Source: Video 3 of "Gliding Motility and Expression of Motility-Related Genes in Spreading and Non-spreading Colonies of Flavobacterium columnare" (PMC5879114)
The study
F. columnare is a rod-shaped bacterial fish pathogen that forms different colony types on agar: rhizoid (Rz), rough (R) and soft (S). The authors image the three types of strain B067 at low and high nutrient levels and measure expression of genes linked to gliding motility and the type IX secretion system.

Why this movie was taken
It is one of a set comparing colony types and nutrient levels at the colony edge. It shows the Rz type at the low level (0.5xN Shieh: peptone and yeast extract halved). Overnight culture was pipetted between the bottom of a chambered slide and an agar layer, grown overnight at room temperature, and filmed at the edge of the colony. Single greyscale panel; no fluorescent marker is described. Nikon laser scanning confocal, 488 nm laser, 60x water objective. Playback is sped up 4 times; no clock is printed, the frame interval is not given, and about half the frames are repeats. Scale bar 10 µm.

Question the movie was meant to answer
How do individual cells and groups of cells at the colony edge behave, and how are they arranged, at this nutrient level?

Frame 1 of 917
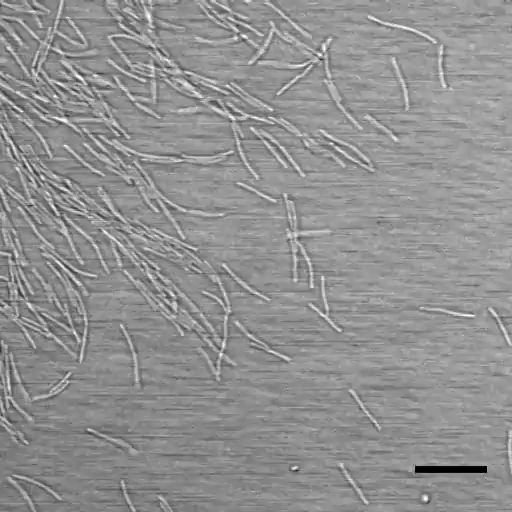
This is the edge of a *Flavobacterium columnare* rhizoid colony, grown in the thin space between glass and agar. The cells are slender, flexible rods, mostly about 5 to 10 µm long here, and the species has no flagella. In the related *F. johnsoniae*, proton-driven motors in the envelope carry adhesins such as SprB along a helical track on the cell surface. When the adhesins grip the substrate, the cell glides. The type IX secretion system exports these adhesins, so secretion and motility are coupled (PMC8444969), and *F. columnare* probably works in a similar way. The movie asks how cells move, alone and in groups, when peptone and yeast extract are halved.

The colony is arranged as a loose front. Behind it, rods lie side by side and end to end in tapering, branching streams that point toward open agar, an order that would fit cells following one another outward. Ahead of the streams, single rods and small clusters are scattered, including several cells crossed at one point. Bent rods show that the cell body is flexible. A still frame cannot show which cells are gliding, whether the edge is advancing, or whether the isolated cells moved out or grew there.

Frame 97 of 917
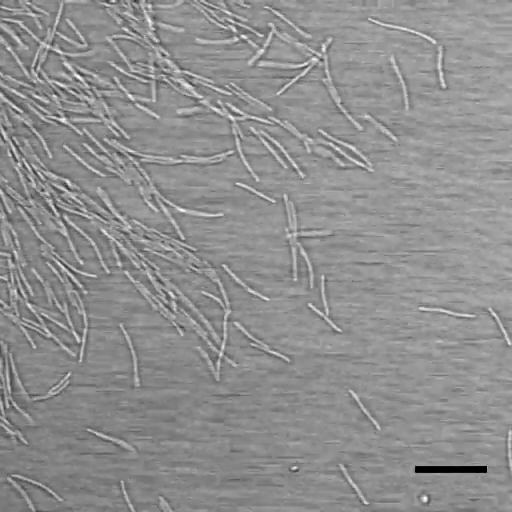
The outline of the colony edge holds still while a few packed rods behind it have begun to slide. At the base of the upper stream, one rod's colony-side pole sits about 0.6 µm farther outward, and a curved rod beside the base has shifted outward by a few tenths of a micrometre. The stream tips keep their place, the crossed cluster stays joined at the same point, and the paired cells at the tip of the upper stream neither part nor extend.

Isolated rods ahead of the streams do not drift, turn or tumble, which suggests they are held by surface adhesins, by the agar pressing on them, or both. Rhizoid cells of this same strain, grown between glass and agar, were found tied to the surface and to each other by thin fimbria-like strings (PMC4094633). In *F. johnsoniae*, gliding cells average about 1.7 µm per second (PMC8986121). The slides here are short, but without a frame interval their speed cannot be compared. The stillness of the lone cells cannot be attributed to reduced nutrients.

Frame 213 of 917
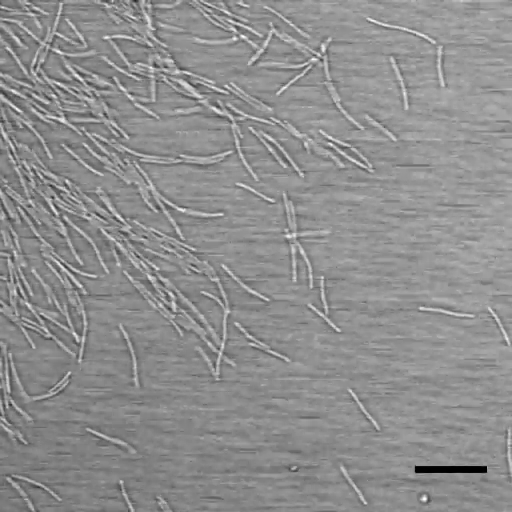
Packed rods now slide clearly past one another, in both directions, while the edge of the colony keeps its shape. At the base of the upper stream, the rod that had begun to move has travelled about 2.4 µm farther outward along its axis. Close by, the curved rod that had edged outward has reversed and moved about 1 µm back toward the colony, with both poles shifting. The stream tips hold, the crossed cells ahead keep their junction, and the isolated rods neither glide, flip nor divide.

A cell that reverses while its neighbour runs outward is hard to explain by a general outward push from growth, so active gliding is the likelier cause, although contact forces from overlapping cells are not excluded. The lone rods have open space around them and still do not move, so crowding is not what stops them. More likely, adhesion or confinement under the agar holds them, or their motors are idle. In *F. johnsoniae*, adhesins can also move along a cell that makes no net progress, and unlabelled imaging would not show that here.

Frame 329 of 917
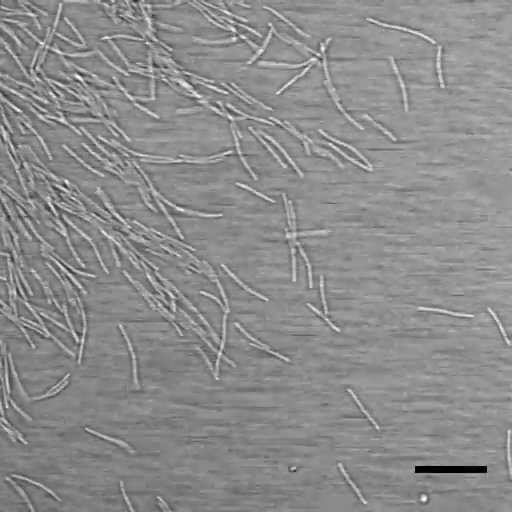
The front holds its position for a third interval, but rods inside the colony keep sliding by one to two micrometres. The rod moving out from the base of the upper stream has gone about 1.5 µm farther, and another on the outer flank about 1 µm. The curved rod nearby backs up by a further 1.5 µm or so, then stops with its pole against the end of another cell. Nearer the colony, beside the lower stream, other rods have also moved outward by about a micrometre. The stream tips, the crossed cells and the lone rods keep their places and angles.

Slips that reach two micrometres or more, run both ways and shift both poles of a cell look like gliding along neighbours. The backward runner stops where it meets another cell, as if blocked, though a pause would look the same. Such opposed movements largely cancel, so they do not carry the edge forward. Packed cells may be less firmly held to the glass or agar than the lone rods, or may use their neighbours as a surface to glide on. No lone rod visibly divides or lengthens, so growth is not measurably expanding the edge.

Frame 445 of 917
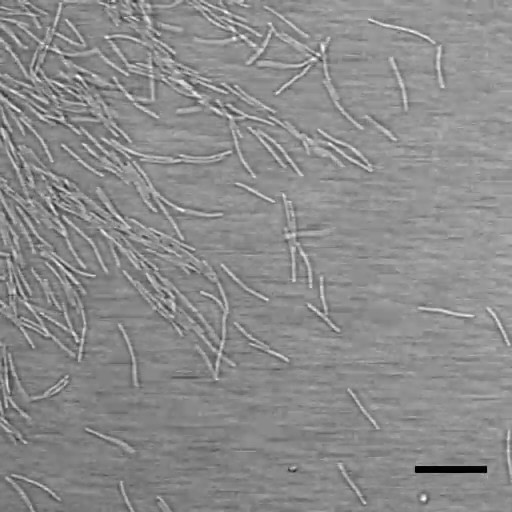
The colony edge remains in place, while one rod glides steadily outward along the outer flank of the upper stream. Its leading pole has come clear of the dense base and moved about 2 µm in this interval. It is probably the same cell that left the base earlier, although overlap hid part of its path. Two other cells move with it: a rod higher on the flank goes about 0.9 µm outward, and a rod lying just behind the leading group about 0.6 µm, with both poles shifting together. The leading pair itself and the rods ahead of it stay put. Sliding that continues over several intervals at a similar pace fits gliding better than a single release of bending strain.

In the crossed cluster, the sideways rod keeps its angle and its junction. It looks fainter than its neighbours, so it may lie slightly above the glass across the other cells, but its changing sharpness is flicker between frames and does not show flexing.

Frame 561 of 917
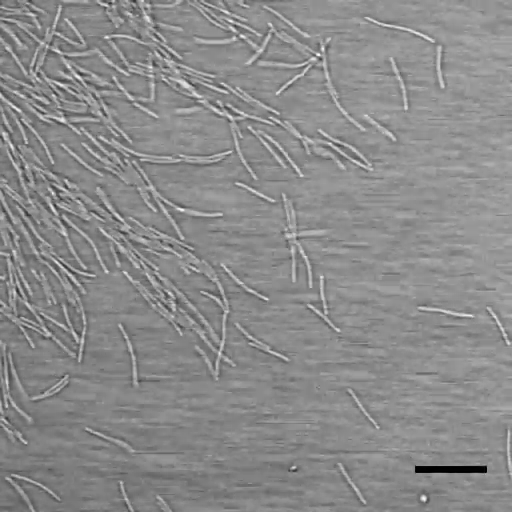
The colony edge still makes no net advance, but the rod on the outer flank of the upper stream has glided another 2.5 µm outward, more than a third of its length. The rod higher on the flank follows by about 1 µm, and the one just behind the leading group moves about 0.5 µm. All three travel outward along neighbouring cells, so the stream works like a lane along which individuals pass at different paces while its tip stays fixed.

Ahead of the streams, changes are much smaller. The free tip of the curved cell chain trailing from the star-like cluster sits about 0.3 µm farther out. The long rod farthest ahead there has its colony-side pole about 0.3 µm farther back while its outward pole stays, so it did not slide bodily; a bent, partly adherent cell settling flatter could do this. The remaining lone rods stay fixed to within about 0.1 µm. The restraint on isolated cells is therefore strong, and differs sharply from that on packed ones.

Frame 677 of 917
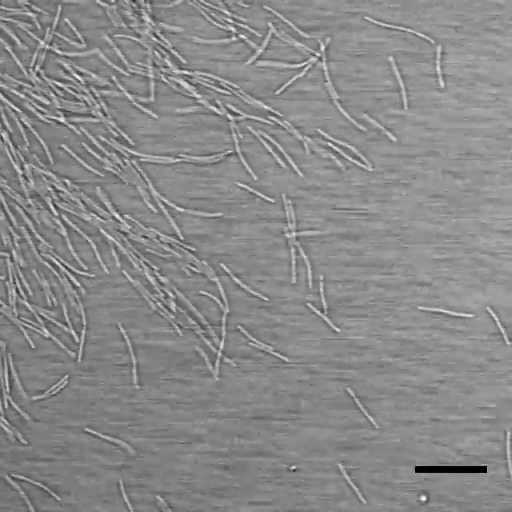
The front still does not advance, but the gliding rod on the outer flank of the upper stream has moved a further 2.6 µm outward. It has caught up with the rod ahead and now lies alongside that cell's rear, so the two form a continuous, gently bowed line. The rod ahead has also shifted outward by about 0.6 to 0.8 µm, which could be its own gliding or a push from behind. The stream's leading pair has not shifted, so this traffic is absorbed within the group.

Beyond the lower stream, the inner cell of a staggered pair has slid about 0.6 µm outward against its partner. Both its poles move together and the partner stays still, so this is displacement of the whole cell rather than growth or one end relaxing. Only one neighbour touches it, which makes active gliding along that neighbour the likelier cause. Most lone rods stay fixed. The sideways rod in the crossed cluster keeps its attachment and angle.

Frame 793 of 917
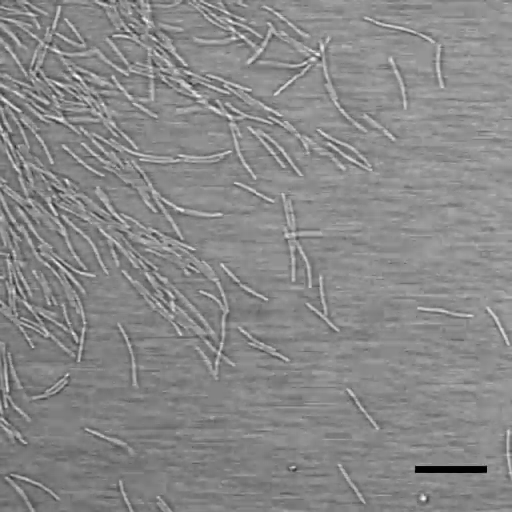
The colony edge still does not advance, while the rod on the outer flank of the upper stream glides about 2 µm farther and passes alongside the rod that lay ahead of it. Its two poles move together and its length stays near 6.7 µm, so the cell is travelling and not elongating. The rod it is passing has stopped. Near the stream's base another rod seems to have set off along the lane that the first mover used, though overlap makes this tentative.

Contacts along the rods' sides therefore form and loosen while the group keeps its shape, and cells overtake one another within the stream. This sustained outward run is most simply explained as gliding along neighbours, because one cell moves far while the cells touching it move little. The leading pair stays put. Beyond the lower stream, the inner cell of the staggered pair creeps another 0.3 µm outward and then stops. Other lone rods and the crossed cluster show no displacement, so local attachment or idle motors still hold them.

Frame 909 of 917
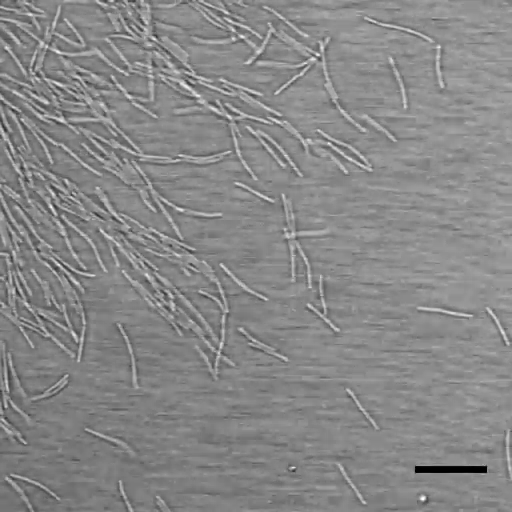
This is the most active interval, yet the colony edge does not advance. The outer-flank rod of the upper stream moves another 1.5 to 2 µm outward, with both poles displaced together. It is not alone: in the dense region nearer the colony a rod emerges from among its neighbours and its outward pole runs almost 4 µm into a gap, until it nearly meets another cell. At the base of the upper stream a broad, blurred body, probably one or two cells slightly out of focus, also moves several micrometres outward. Several cells are therefore gliding independently inside the group at once. The leading pair holds its place, so none of this reaches the tip.

In the crossed cluster, the sideways rod keeps its junction and length. It flickers in sharpness from frame to frame, which gives no evidence of flexing or growth.

The remaining lone rods are essentially still. At this nutrient level, the filmed edge therefore behaves as an anchored rim with active gliding traffic behind it, although one movie cannot attribute that to nutrients.

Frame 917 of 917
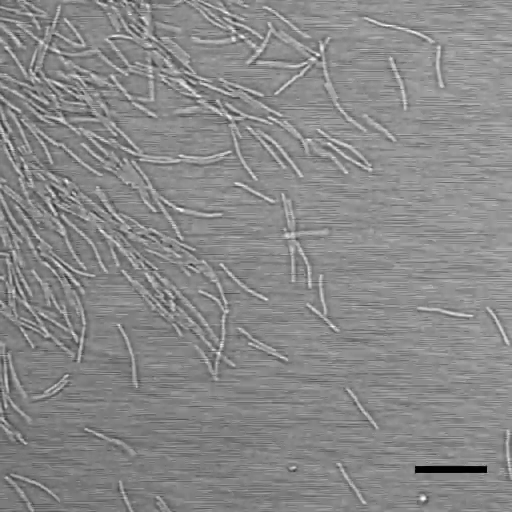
The colony edge does not visibly change over these last few frames: the streams, the leading pair and the lone rods keep their positions and angles. At the pace of the last interval, the gliding rod on the outer flank would cover only about 0.15 µm in this time, so its apparent stillness does not show that it has paused. The interval is also too short to judge growth.

In the crossed cluster, the sideways rod keeps its junction while its free end fades and sharpens from one frame to the next. Such changes come and go throughout, without any trend, so they are best read as imaging noise on a faint cell rather than flexing.

The movie therefore closes on an anchored rim with sliding cells behind it. Whether adhesion, agar confinement or idle motors holds the lone cells remains open, and the role of nutrients needs the companion movies.

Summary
Rhizoid-type *F. columnare* cells hold a branched colony edge in place while individual packed cells glide along their neighbours behind it. In the related *F. johnsoniae*, envelope motors drive gliding by moving adhesins that the type IX system secretes (PMC8444969); similar machinery is likely here but is not visible. At frame 1, rods form aligned, tapering streams pointing to open agar, with lone rods, pairs and clusters ahead. Sliding is present from the first interval. One rod on the upper stream's outer flank moves about 12 µm outward between frames 329 and 909, nearly twice its own length of about 6.7 µm, and probably began at the stream's base before frame 100. A curved rod near that base edges outward, then reverses and backs up about 2.5 µm by frame 329. After frame 760, an inner rod runs almost 4 µm outward. Stream tips and crossed cells stay put, and most lone cells stay within about 0.1 µm once a shared drift of about 0.3 µm is removed. Without a frame interval, speeds cannot be given firmly. If the file plays at about 30 frames per second, the fourfold speed-up would make the flank rod's pace roughly 0.15 µm per second, about a tenth of gliding *F. johnsoniae* (1.7 µm per second, PMC8986121).

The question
This movie answers the question largely. Arrangement is clear: cells at the edge lie side by side and end to end in branching streams, with scattered rods and small clusters ahead. Behaviour differs by place. Packed rods, mainly in the upper stream and the dense region behind it, slide lengthwise, mostly outward but sometimes back; the lower stream is nearly still. Groups keep their outlines, no cell leaves or joins a stream tip, and isolated rods stay fixed, apart from the inner cell of a staggered pair, which slides about 0.9 µm along its partner. Companion movies add context: the rhizoid edge at the higher nutrient level and the rough-type edge at the low level show no comparable cell movement, whereas lone rhizoid cells in the motility movie at the low level pivot and shift. This fits more movement within groups at low nutrients, but with one movie per condition it is not proof.

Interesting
First, the slides occur among touching rods, while lone rods stay fixed. Neighbours may offer a better gliding surface, or keep cells off a sticky substrate. The long, steady run and the reversal favour gliding over pushing, of which I am fairly confident; why contact matters is a guess. Timed tracking of sparsely labelled wild-type and gliding-mutant cells in mixed colonies would test this.

Second, several cells stay joined at or near their poles, in the star-like cluster and V-shaped pairs, throughout. This could reflect polar adhesion, incomplete separation after division, or simply cells trapped in contact. Rhizoid cells of this strain carry thin strings linking them to glass and to each other (PMC4094633), which could hold them. The persistence is clear; the mechanism is a guess. Membrane and adhesin labelling, with lineage tracking, would distinguish these.

Third, most isolated rods keep their length to within about 2%, and none divides. The movie may cover little of a cell cycle, or edge cells may be growing slowly. I am fairly sure of the observation, but not of its meaning. Hours-long timed imaging at both nutrient levels, with a growth reporter, would tell.

